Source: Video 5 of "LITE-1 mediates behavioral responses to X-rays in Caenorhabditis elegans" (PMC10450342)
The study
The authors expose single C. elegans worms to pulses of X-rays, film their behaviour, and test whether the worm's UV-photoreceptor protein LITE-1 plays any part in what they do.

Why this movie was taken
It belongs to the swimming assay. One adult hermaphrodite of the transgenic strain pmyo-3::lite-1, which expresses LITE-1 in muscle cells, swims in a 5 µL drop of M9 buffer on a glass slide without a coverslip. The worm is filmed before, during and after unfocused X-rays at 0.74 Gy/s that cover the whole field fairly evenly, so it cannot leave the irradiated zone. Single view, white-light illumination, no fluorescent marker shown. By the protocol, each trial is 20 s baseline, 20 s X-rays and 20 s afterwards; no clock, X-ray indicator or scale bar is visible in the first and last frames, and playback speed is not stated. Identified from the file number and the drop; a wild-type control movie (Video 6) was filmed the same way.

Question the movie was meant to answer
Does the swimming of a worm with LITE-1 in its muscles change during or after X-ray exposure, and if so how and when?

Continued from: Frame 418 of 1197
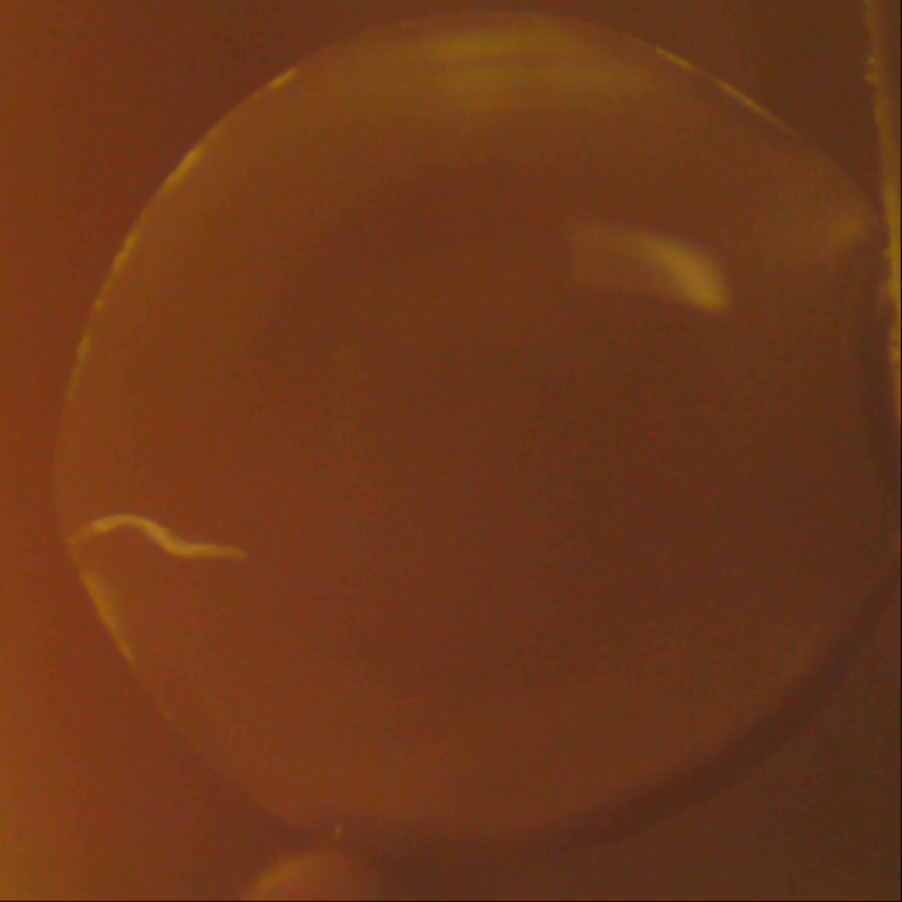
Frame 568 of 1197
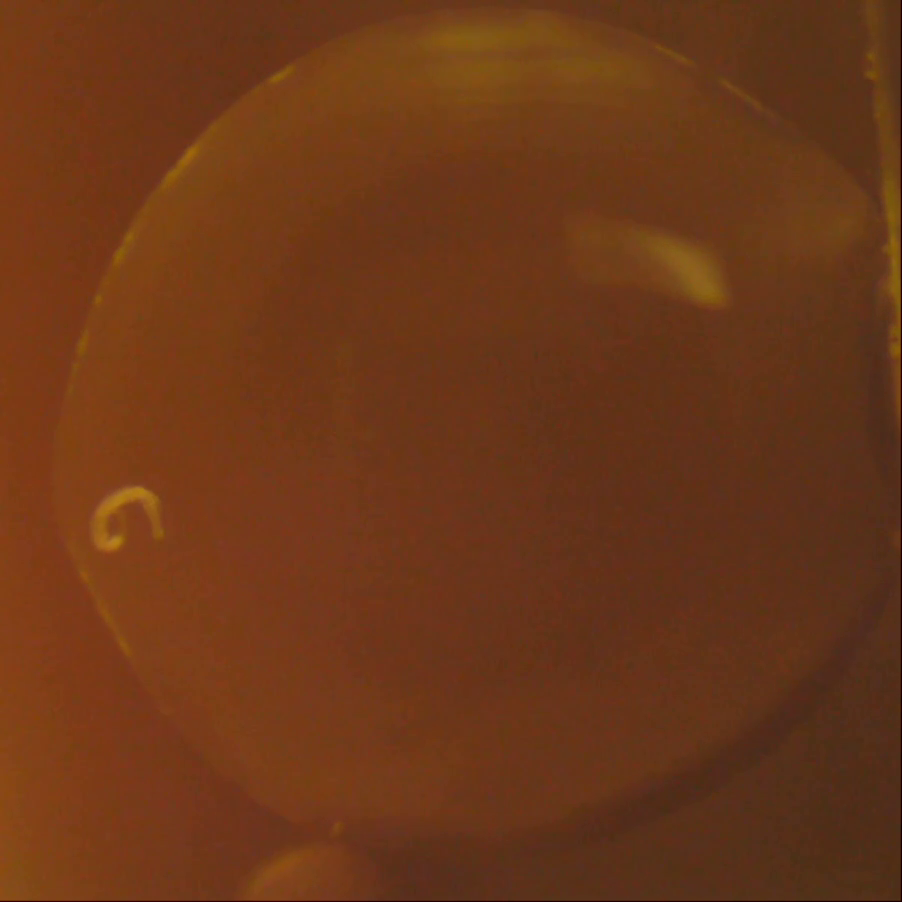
The worm slowly regains deep bending, so its LITE-1-bearing muscle is recovering from contraction, but it does so in single, held postures and not in a swimming rhythm. It first stays shallow and nearly still for several seconds, passing through an almost straight posture and a shallow S. It then makes a deep hook that it keeps for about two seconds, opens through an S and a broad arch, nearly straightens, and finally curls tightly with both ends clear of the liquid's edge.

A hook held that long, where baseline bends lasted a fraction of a second, suggests that muscle can now shorten strongly on one side while the other yields, but lets go slowly. Lingering calcium or incomplete shut-off of LITE-1 could cause that; weak motor drive is an alternative. The deep hook forms with the head still near the rim, so the edge does not by itself prevent deep bends.

The large bends all curve to one side. That could be repeated turning driven by head and body motor neurons, since LITE-1 in muscle on both sides would not obviously favour one. The end-to-end shortening is mostly coiling, but along its curve the trunk is still shorter than in baseline.

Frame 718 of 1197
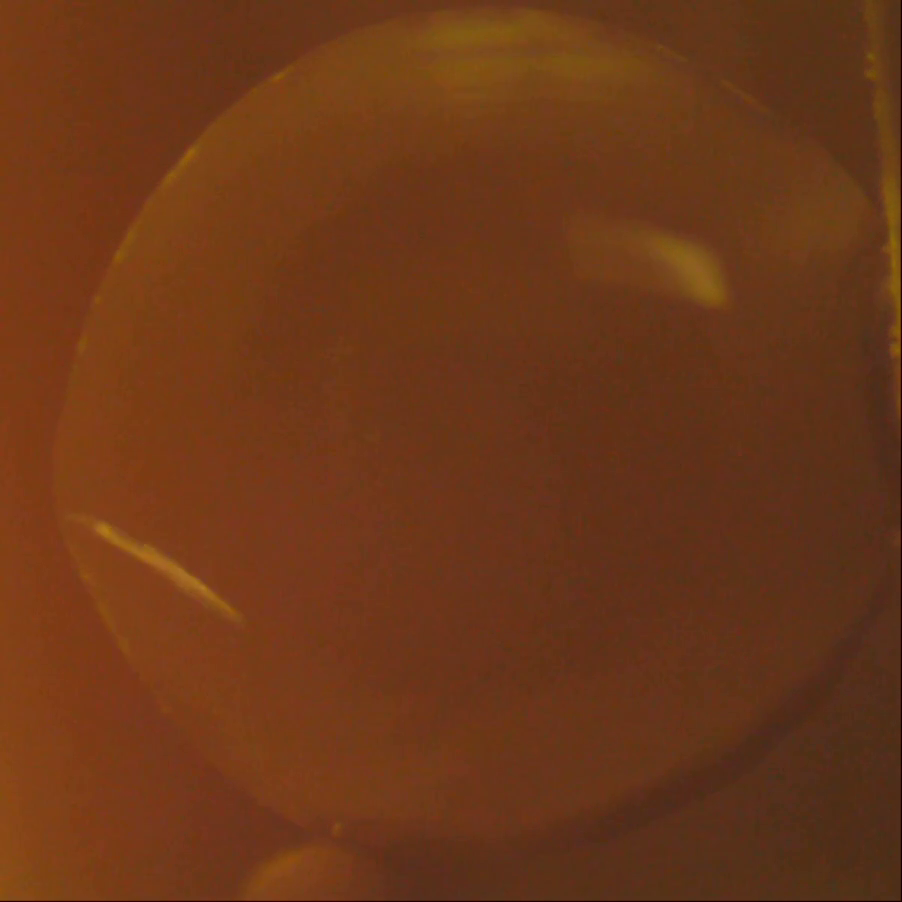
The worm is bending deeply to both sides again, so dorsal and ventral muscle can now shorten and let go in turn after the X-rays, though still slowly. The tight coil is held for about two seconds before it opens into an S; the rim-side head part then hooks the opposite way. After straighter postures and an arch comes a deep U, also opposite to the coil, with blurred ends as in an active stroke. This weakens my earlier suggestion of repeated one-sided coiling.

The pace picks up within the interval: the body is almost still at the start and reshapes faster toward the end, yet it changes only about half as much from sample to sample as in baseline. The head returns to, or stays near, the margin, which limits travel and may make the strokes uneven, but slow release by muscle that was recently contracted probably contributes.

The worm finishes almost straight, and now visibly long, with its trunk close to baseline length. Straightness without shortening fits a passing phase and relaxed muscle, not the stiff, short rod seen during the X-rays.

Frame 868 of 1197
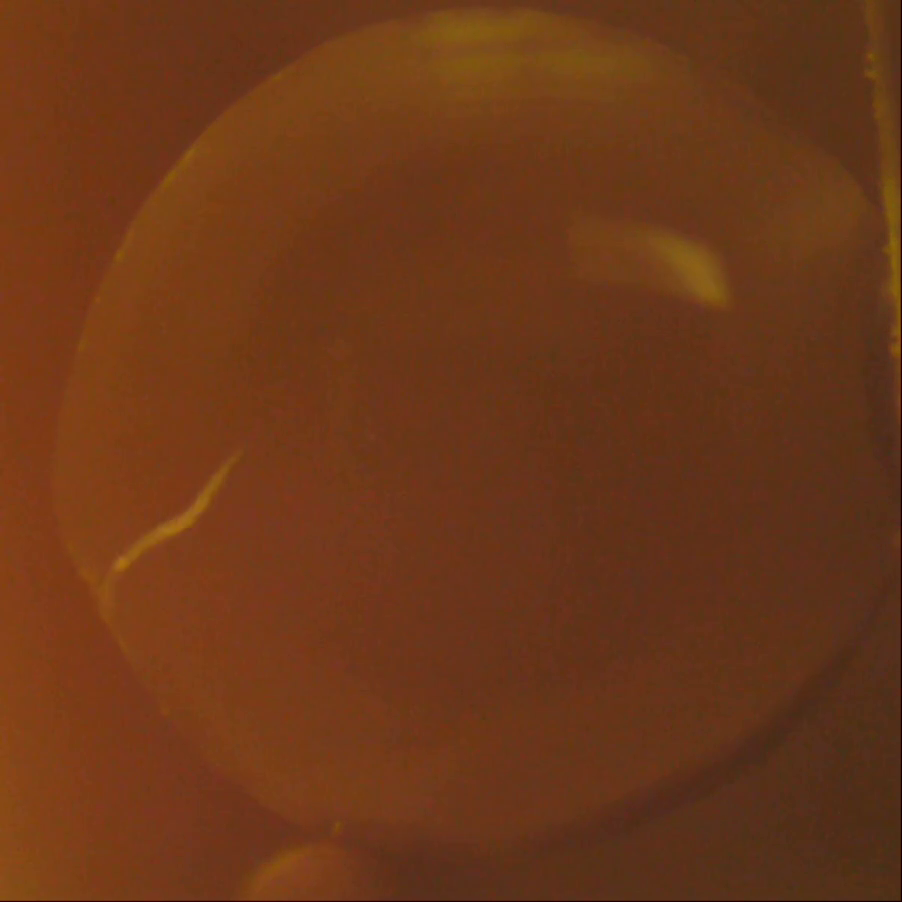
The worm keeps recovering: deep bends to both sides now follow one another more quickly, while its head mostly stays at the drop's margin. The straight posture at the start gives way to a bend at once, so it was not a stiff, contracted hold.

The worm hooks at the head, arches, nearly straightens again at a new angle to the rim, and forms a deep C that tightens slowly into a nearly closed ring just inside the edge; it then opens into a shallow S with the head back at the rim. Muscle on both sides can therefore shorten and release deeply, but the C and ring take about two seconds, so release is still slower than in baseline at times.

During one swing the free half smears into a fan while the rim-side end stays sharp, the pattern expected if surface tension holds one end and absorbs thrust. The held end has the translucent tip and bright patch that led during forward swimming, so it is probably the head, and the sweeping part the tail. The head slides along the rim, so the hold is loose. Residual muscle tone or reduced motor drive could still contribute to the little travel.

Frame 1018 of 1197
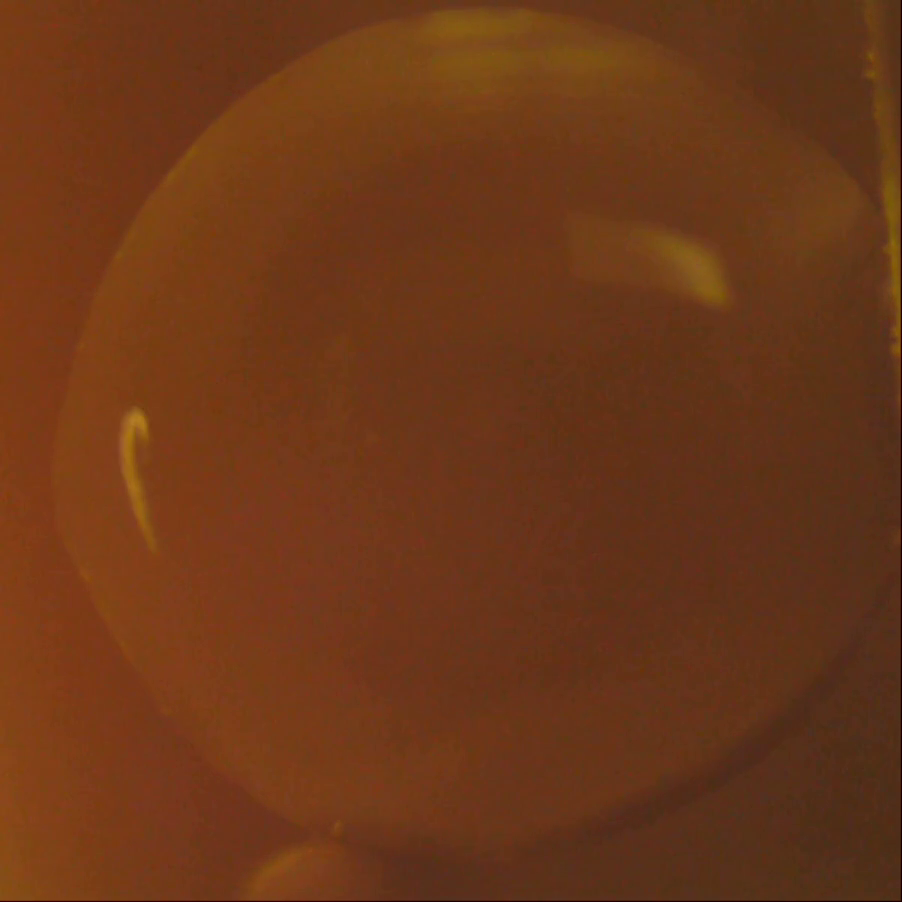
The worm comes clear of the rim and moves its head to a different stretch of margin, about a minute after the X-rays if the film runs at 10 frames per second. Its muscle now produces strong, quickly reversed bends. At first the head stays at the edge while the tail half waves in deep S shapes. The worm then bends into a C, reverses, curls into a nearly closed ring just inside the drop, and straightens with its head toward the margin farther along. A similar coil occurred in baseline, so this one is not by itself an X-ray effect; it is probably an omega-like turn that pulled the body off the rim and reoriented it.

The head later hooks one way, then sharply the other as it leaves the edge again. The body looks short near the end, but the head is folded over or tilted there, which explains this better than tonic LITE-1-driven contraction.

The finely tapered end pointing into the drop is the tail, as before. Outline changes are now about three quarters of the baseline level, so recovery is well advanced, though the worm still travels little.

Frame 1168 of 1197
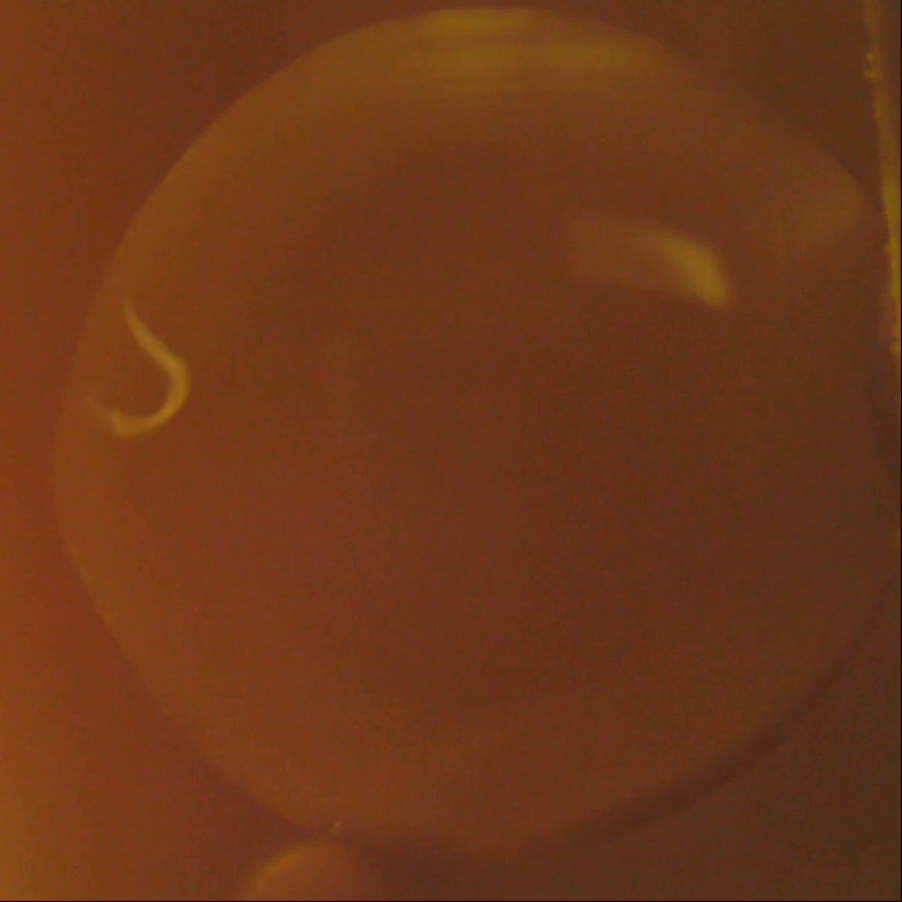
The worm stays clear of the rim for much of this interval, bending deeply and turning through a large angle, so its muscle and motor circuits can generate and switch postures late after the X-rays. The folded head opens into a broad C, then an arch; the worm turns, curls into another ring, and bends to both sides while its head points into the drop. The head then comes back to the margin while the rest stretches nearly straight into the drop, and finally the body forms a deep C.

The full length reappears, which supports folding, and not LITE-1-driven contraction, as the reason the worm looked short before. The end that hooks and steers carries the translucent tip and bright patch, as a head moved by its own motor neurons would.

The worm still travels only about a body length along the margin, even where it looks unpinned, and quick strokes alternate with slower, held ones. Steering or the shallow liquid could explain the poor travel, but incomplete recovery of swimming drive or slow muscle release remains possible.

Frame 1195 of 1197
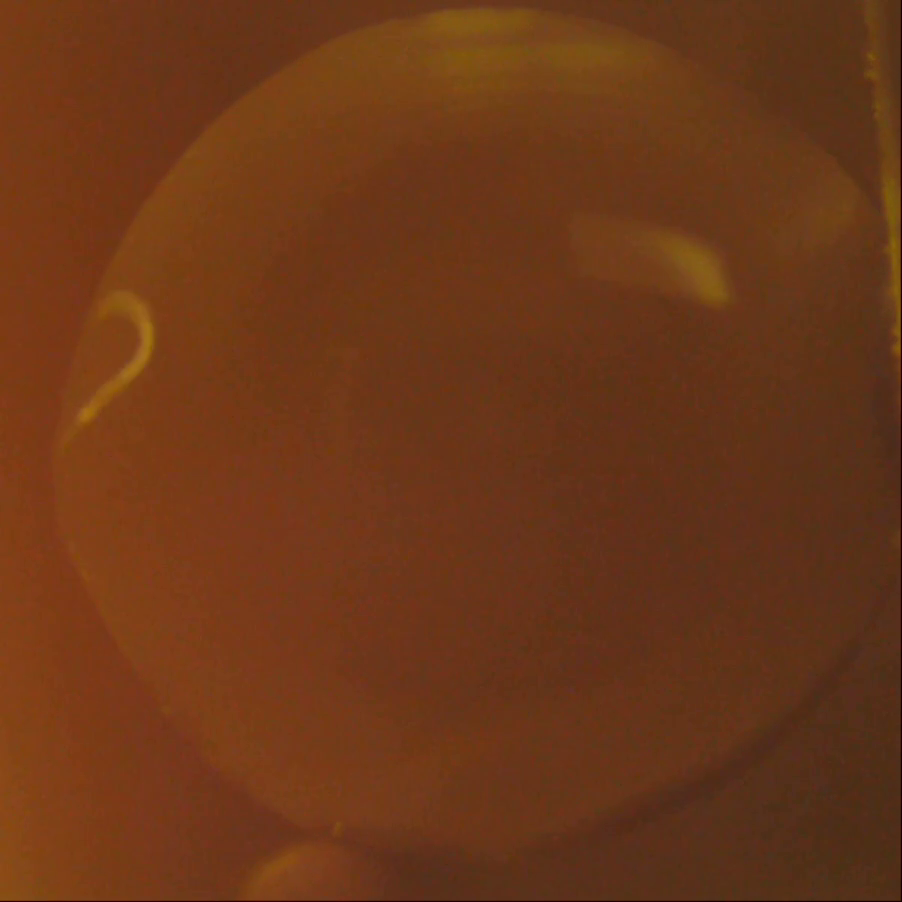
The worm ends the movie bending vigorously, so motor neurons can again drive muscle on both sides in alternation more than a minute after the X-rays, if the film runs at 10 frames per second. The C reverses, tightens into a nearly closed ring, swings into an opposite hook and then an S; a second ring and an almost identical hook follow. That repeat takes about 1.4 s and includes bends to both sides. Such deep, quickly released bends show that the contraction seen under X-rays has ended.

The worm barely travels, probably because the rim keeps redirecting it, though repeated coiling could also be a lasting change in motor pattern. The faint, tapering tip at the margin in each hook, with the bright patch behind it, is the head.

Overall, this worm swam normally at first under X-rays, slowed after about 4 s, and then lay short and almost motionless for several seconds before recovering slowly over tens of seconds. That is a reversible paralysis with contraction, as expected if X-rays engage LITE-1 in muscle. The wild-type worm filmed the same way kept thrashing throughout.

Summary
The worm swims by alternating contraction of dorsal and ventral body-wall muscle. This strain's muscle also carries LITE-1, so activation on both sides should shorten, stiffen and still the body. Times assume the label spans 20 s of X-rays, giving about 10 frames per second. In baseline (0–20 s) the worm thrashes, swims head first to the rim, turns and leaves. Under X-rays it thrashes normally for about 4 s (to frame 241), then slows and holds stiff arcs while still clear of the rim. From about frame 311 to 385 (31–38 s) it lies almost motionless with its head at the rim, its trunk shortened by roughly a quarter to a third. It eases partly just before the label goes (about 403). Afterwards it sweeps slowly, nearly stops, then makes deep but held hooks and coils (48–59 s). Trunk length is near baseline by 718 (72 s), and motion is about three quarters of baseline by 87–102 s. It ends bending vigorously to both sides but travelling little. The recorded recovery, about 80 s, is longer than the 20 s stated.

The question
Yes. Swimming gives way to contraction and near-complete paralysis during exposure, after a delay of a few seconds, and recovers slowly after it. Frame-to-frame change in body outline falls from 0.73 to 0.09. It is 0.2–0.3 in the first 20 s or so afterwards and reaches about 0.45–0.6 late in the film. The rim is not the cause: slowing began away from it, and in baseline the worm bent deeply there. The wild-type worm, filmed the same way, stays at about 0.65–0.8 throughout, even beside the rim. The difference points to LITE-1 in muscle, as blue or UV light and diacetyl also contract such muscle (PMC7755287, PMC13419714). One worm of each kind cannot measure how reliable this is, nor show whether X-rays reach LITE-1 directly or through reactive products.

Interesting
The response starts about 4 s into exposure, at roughly 3 Gy. That could be accumulating product or calcium, or a dose threshold. Confidence in the delay is moderate. Vary dose rate, and image muscle calcium.

The body lengthens and stirs about 2 s before the label goes. Peroxide can suppress LITE-1 light responses (PMC7755287), so radiation-made peroxide might inactivate the receptor; muscle fatigue or desensitisation would look alike. Confidence is low, because an uncurling tail adds to the apparent length. Lengthen the exposure, with and without catalase.

Recovery goes through long-held hooks and coils before alternating strokes return. Slow calcium clearance could let one side contract before the other yields quickly; altered motor drive is the alternative. Confidence is low to moderate, since coils also occur in baseline and the rim hampers late travel. Compare coil duration in many worms in an edge-free chamber, and repeat in a strain lacking neuronal LITE-1.

